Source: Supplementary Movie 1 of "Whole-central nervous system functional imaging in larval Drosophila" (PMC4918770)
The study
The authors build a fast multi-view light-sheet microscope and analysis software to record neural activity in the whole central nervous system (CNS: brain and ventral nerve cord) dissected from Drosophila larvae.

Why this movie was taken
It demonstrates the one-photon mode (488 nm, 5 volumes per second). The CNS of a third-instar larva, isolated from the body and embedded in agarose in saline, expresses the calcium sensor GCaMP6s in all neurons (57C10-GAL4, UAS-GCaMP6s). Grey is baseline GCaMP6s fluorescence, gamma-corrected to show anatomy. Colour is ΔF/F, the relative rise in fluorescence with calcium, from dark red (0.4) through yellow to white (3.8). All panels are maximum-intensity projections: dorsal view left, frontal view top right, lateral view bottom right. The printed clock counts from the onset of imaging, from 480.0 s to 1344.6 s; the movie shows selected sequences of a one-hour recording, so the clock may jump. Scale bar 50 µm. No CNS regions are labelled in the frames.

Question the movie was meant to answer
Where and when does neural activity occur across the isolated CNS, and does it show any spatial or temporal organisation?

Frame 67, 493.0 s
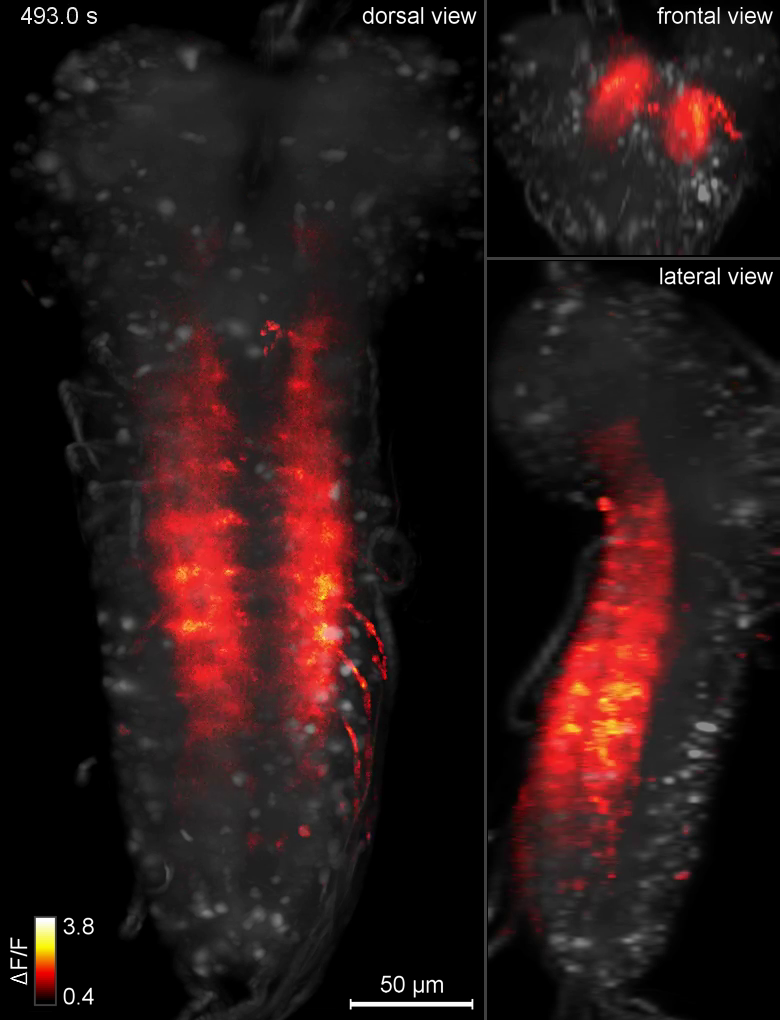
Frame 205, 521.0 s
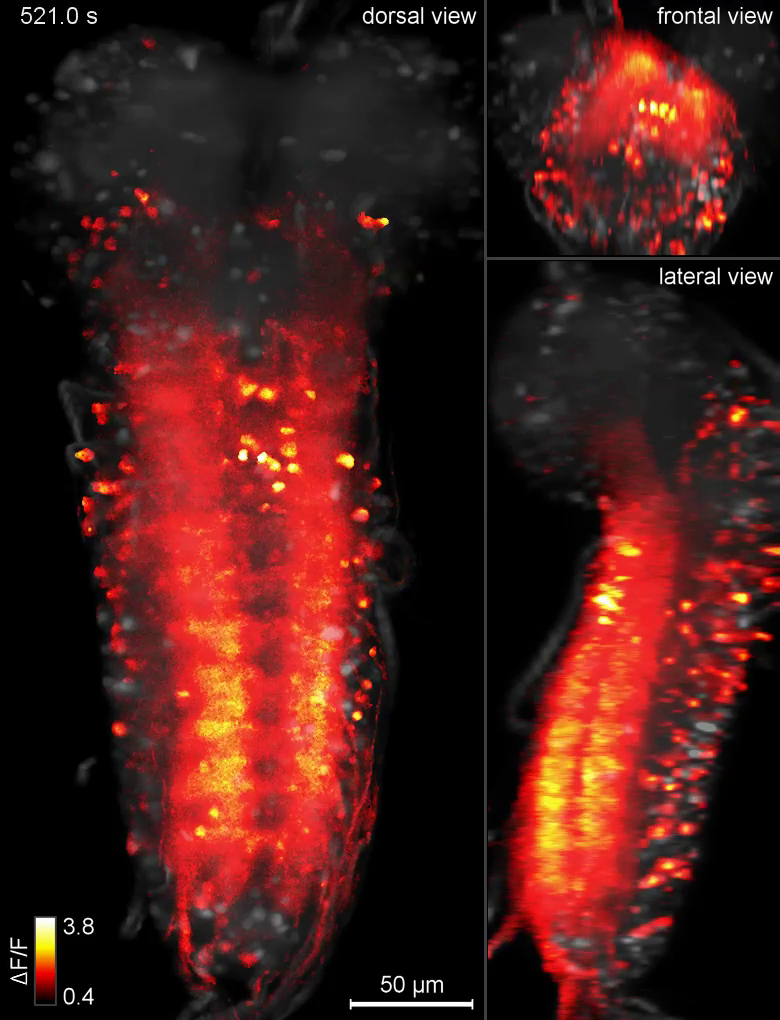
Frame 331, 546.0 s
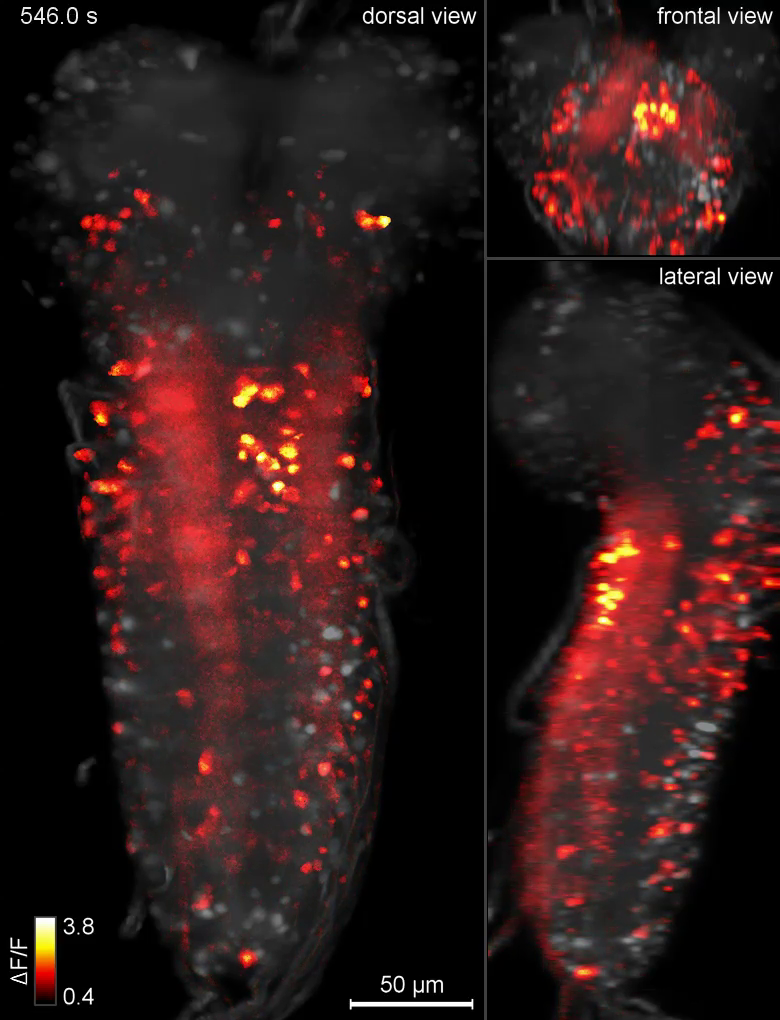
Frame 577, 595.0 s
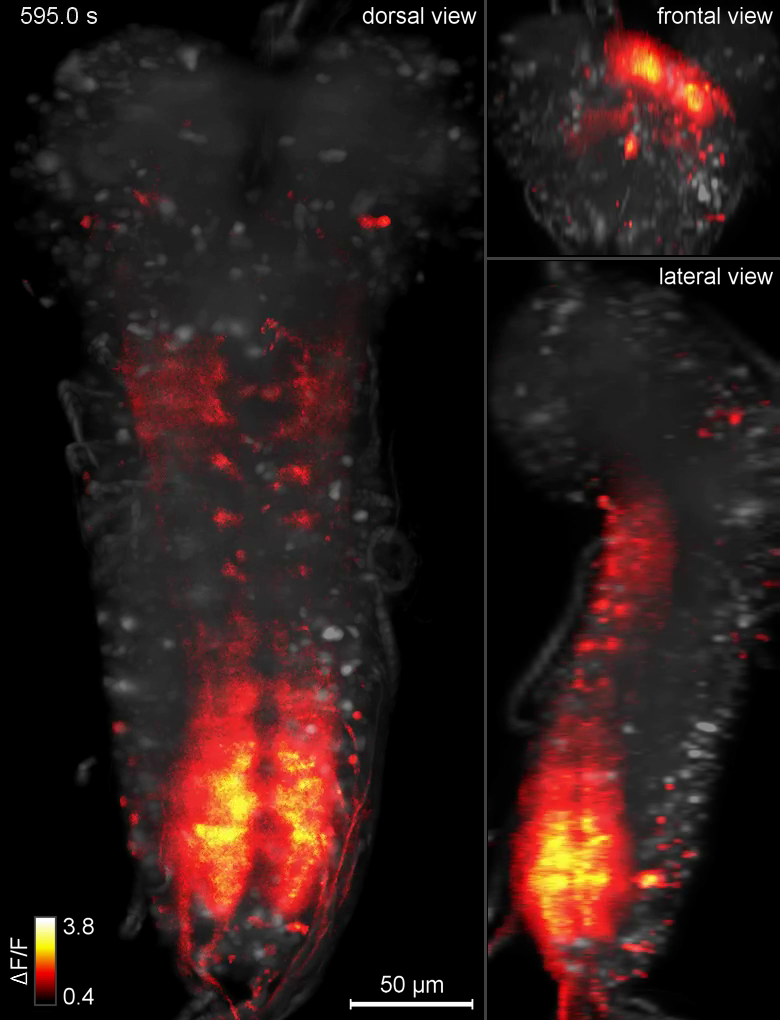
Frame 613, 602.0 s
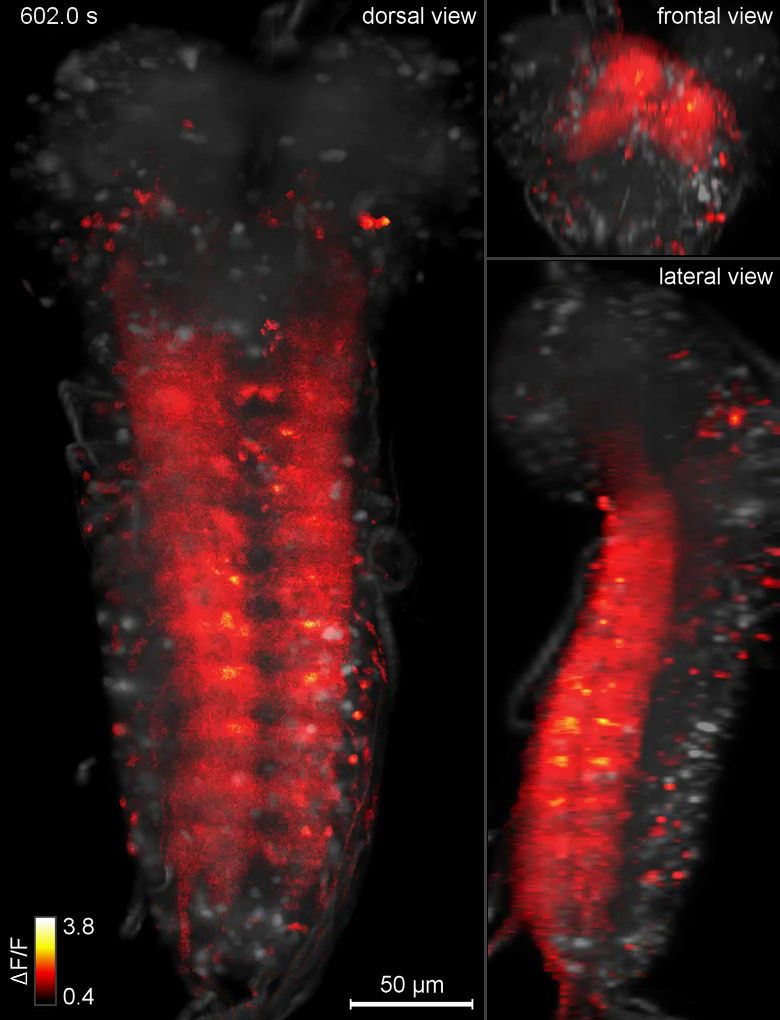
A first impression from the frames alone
Forward and backward waves may use different mediolateral parts of the neuropil. Frames: in forward waves (595, 899.8, 900.8, 1305.6 s) peak ΔF/F sits in discrete, paired segmental patches close to the midline. In backward waves (493, 1146.6 s, and less clearly 806.8 and 821.8 s) the peaks lie farther lateral, in more continuous columns with a wider dark midline. The close-ups cover the same segments, so cord taper does not explain this. The near-synchronous 798.8 s volley, which preceded a backward train, shows the medial forward-like pattern. Inference: the two directions recruit partly different premotor arbors, and the map could identify a programme even when the wave is too fast to order. Some direction-specific interneurons are known, but a pan-neuronal spatial signature would be useful.

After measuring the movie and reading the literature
Forward and backward waves light different neuropil zones
In one isolated fly-larva nerve cord, all 11 forward-crawling-like waves were weighted closer to the midline than all 14 backward ones, a shift of only one to two micrometres whose cellular cause is untested.

Three things were not done. Cell identity cannot be tested with a pan-neuronal label. No second cord with many waves of both directions could be measured wave by wave. The supplementary PDF and its figures were only keyword searched before calls ran out.

In the isolated larval cord, forward-crawling waves run tail to head and backward ones head to tail. The first reader suspected that they use different mediolateral parts of the dorsal neuropil. In this recording they are weighted differently.

Kymographs resolve 14 backward and 11 forward waves. In the greyscale dF/F of Movie 2, the same recording, all 11 forward waves are more medial than all 14 backward waves on both sides: medial/lateral ratio 1.45 vs 1.02 left, 1.15 vs 0.84 right. The centroid shift is only 1.2-1.4 µm, a re-weighting of overlapping profiles. Maps show forward patches flanking the midline in each segment and backward lateral columns. Drift, amplitude, phase and raised background do not explain it.

Several results limit it. Waves cluster in a few bouts and are not independent. A band threshold calls direction in 93-96.5% of wave-bands, but only 15-23 of 25 in the most posterior bands on the peak profile, and a logistic classifier reached 70-80%. Raw fluorescence overlaps marginally on the left. Event S1, posterior-led by its peaks, looks backward-like, partly because it sits on decaying lateral background.

Two further data sets agree weakly. Timing-map information gain, midline to lateral, is 1.06-1.09 forward and 0.78-0.87 backward in dorsal slices, nearly equal in deeper slices, with different time windows. In two-photon Movie 4 the single forward wave is more medial than all 13 backward waves, with a small margin on one ratio.

The cause is inferred. Different arbors may be recruited, or the same ones driven differently; motor dendrites also lie there. Forward activity is also more dorsal, so the axis may be oblique. The proposal that the map identifies too-fast waves is not supported: the 798.8 s example is a forward wave, and synchronous events are intermediate or contradictory.

The paper's Fig. 3 uses one ROI per hemisegment; Figs 2, 4, 5 and 7 do not compare mediolateral weighting. Movies 9 and 10 plot the pattern, unremarked in the passages read. The nearest paper opened, PMC6037780, mapped direction-correlated voxels, but its figure was not viewed. What remains new, provisionally, is the bulk mediolateral difference.

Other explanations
1. Same neurons with different strength (e.g. motor dendrites driven harder in backward waves). For: profiles overlap and the shift is small. Against: nothing available; untested. 35%, and can coexist with the main explanation.
2. Dorsoventral difference seen through a projection of a rolled cord. For: forward activity is about 6-10 display px more dorsal in side view, rows 600-800, and the paper's dorsal/ventral increase differs (3.9 vs 3.1). Against: both sides shift outward; single slices differ. 10% as sole cause; likely contributes.
3. Bout or state rather than direction. For: directions cluster in bouts; S1, posterior-led just after a backward bout, looks backward-like. Against: F2 in a backward bout is medial, B1 from quiet is lateral. 15%.
4. Tonic lateral background. For: it contaminates S1. Against: trough-subtracted and rise-only measures still separate all 25 waves. Under 5% as sole cause.
5. Amplitude or saturation. For: forward centroid follows amplitude. Against: 7 of 7 matched pairs. Under 3%.
6. Speed. Against: mostly similar slopes. Under 5%.
Percentages are judgements; they overlap because rivals can coexist.

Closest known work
Nearest: PMC6037780 (opened, passages). Pan-neuronal GCaMP6f in isolated cords with voxel maps correlated to forward and backward patterns. Same: direction-linked voxel maps and backward-specific structures. Differs: passages read describe segmentally repeated cells and named neurons, not a mediolateral shift of bulk abdominal neuropil. Its Fig. 3 was not viewed and might show it.
PMC6994239 (opened, passages): mediolateral ordering of motor-neuron input sites by forward or backward co-active group, and direction-specific premotor cells; anatomy rather than a bulk functional map.
PMC4637366 (opened, passages): fictive waves, left-right asymmetry; no medial-lateral comparison found.
PMC6572865 and PMC8134441 (abstracts only): named interneurons with direction-dependent activity.
Left as new: the bulk mediolateral weighting difference between directions, measured in one cord and consistent in two weak further data sets.

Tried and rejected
Drift, clipping, amplitude, phase and tonic background do not explain the difference. The 798.8 s 'near-synchronous' case was rejected: it is posterior-led. Synchronous events gave no clean answer, with S1 against. The logistic classifier was weaker than the simple ratio (a check vs 38); the ratio was chosen with the whole data set in view, so 93-96.5% is optimistic. Two-photon: F1 exceeds all 13 B on both ratios for three assumed midlines, but by a small margin over B12 on one (1.05 vs 0.97), and the B-F map shows a backward excess near the middle in the posterior cord. A check ran out of memory and was rewritten. 4 of 10 literature searches used.

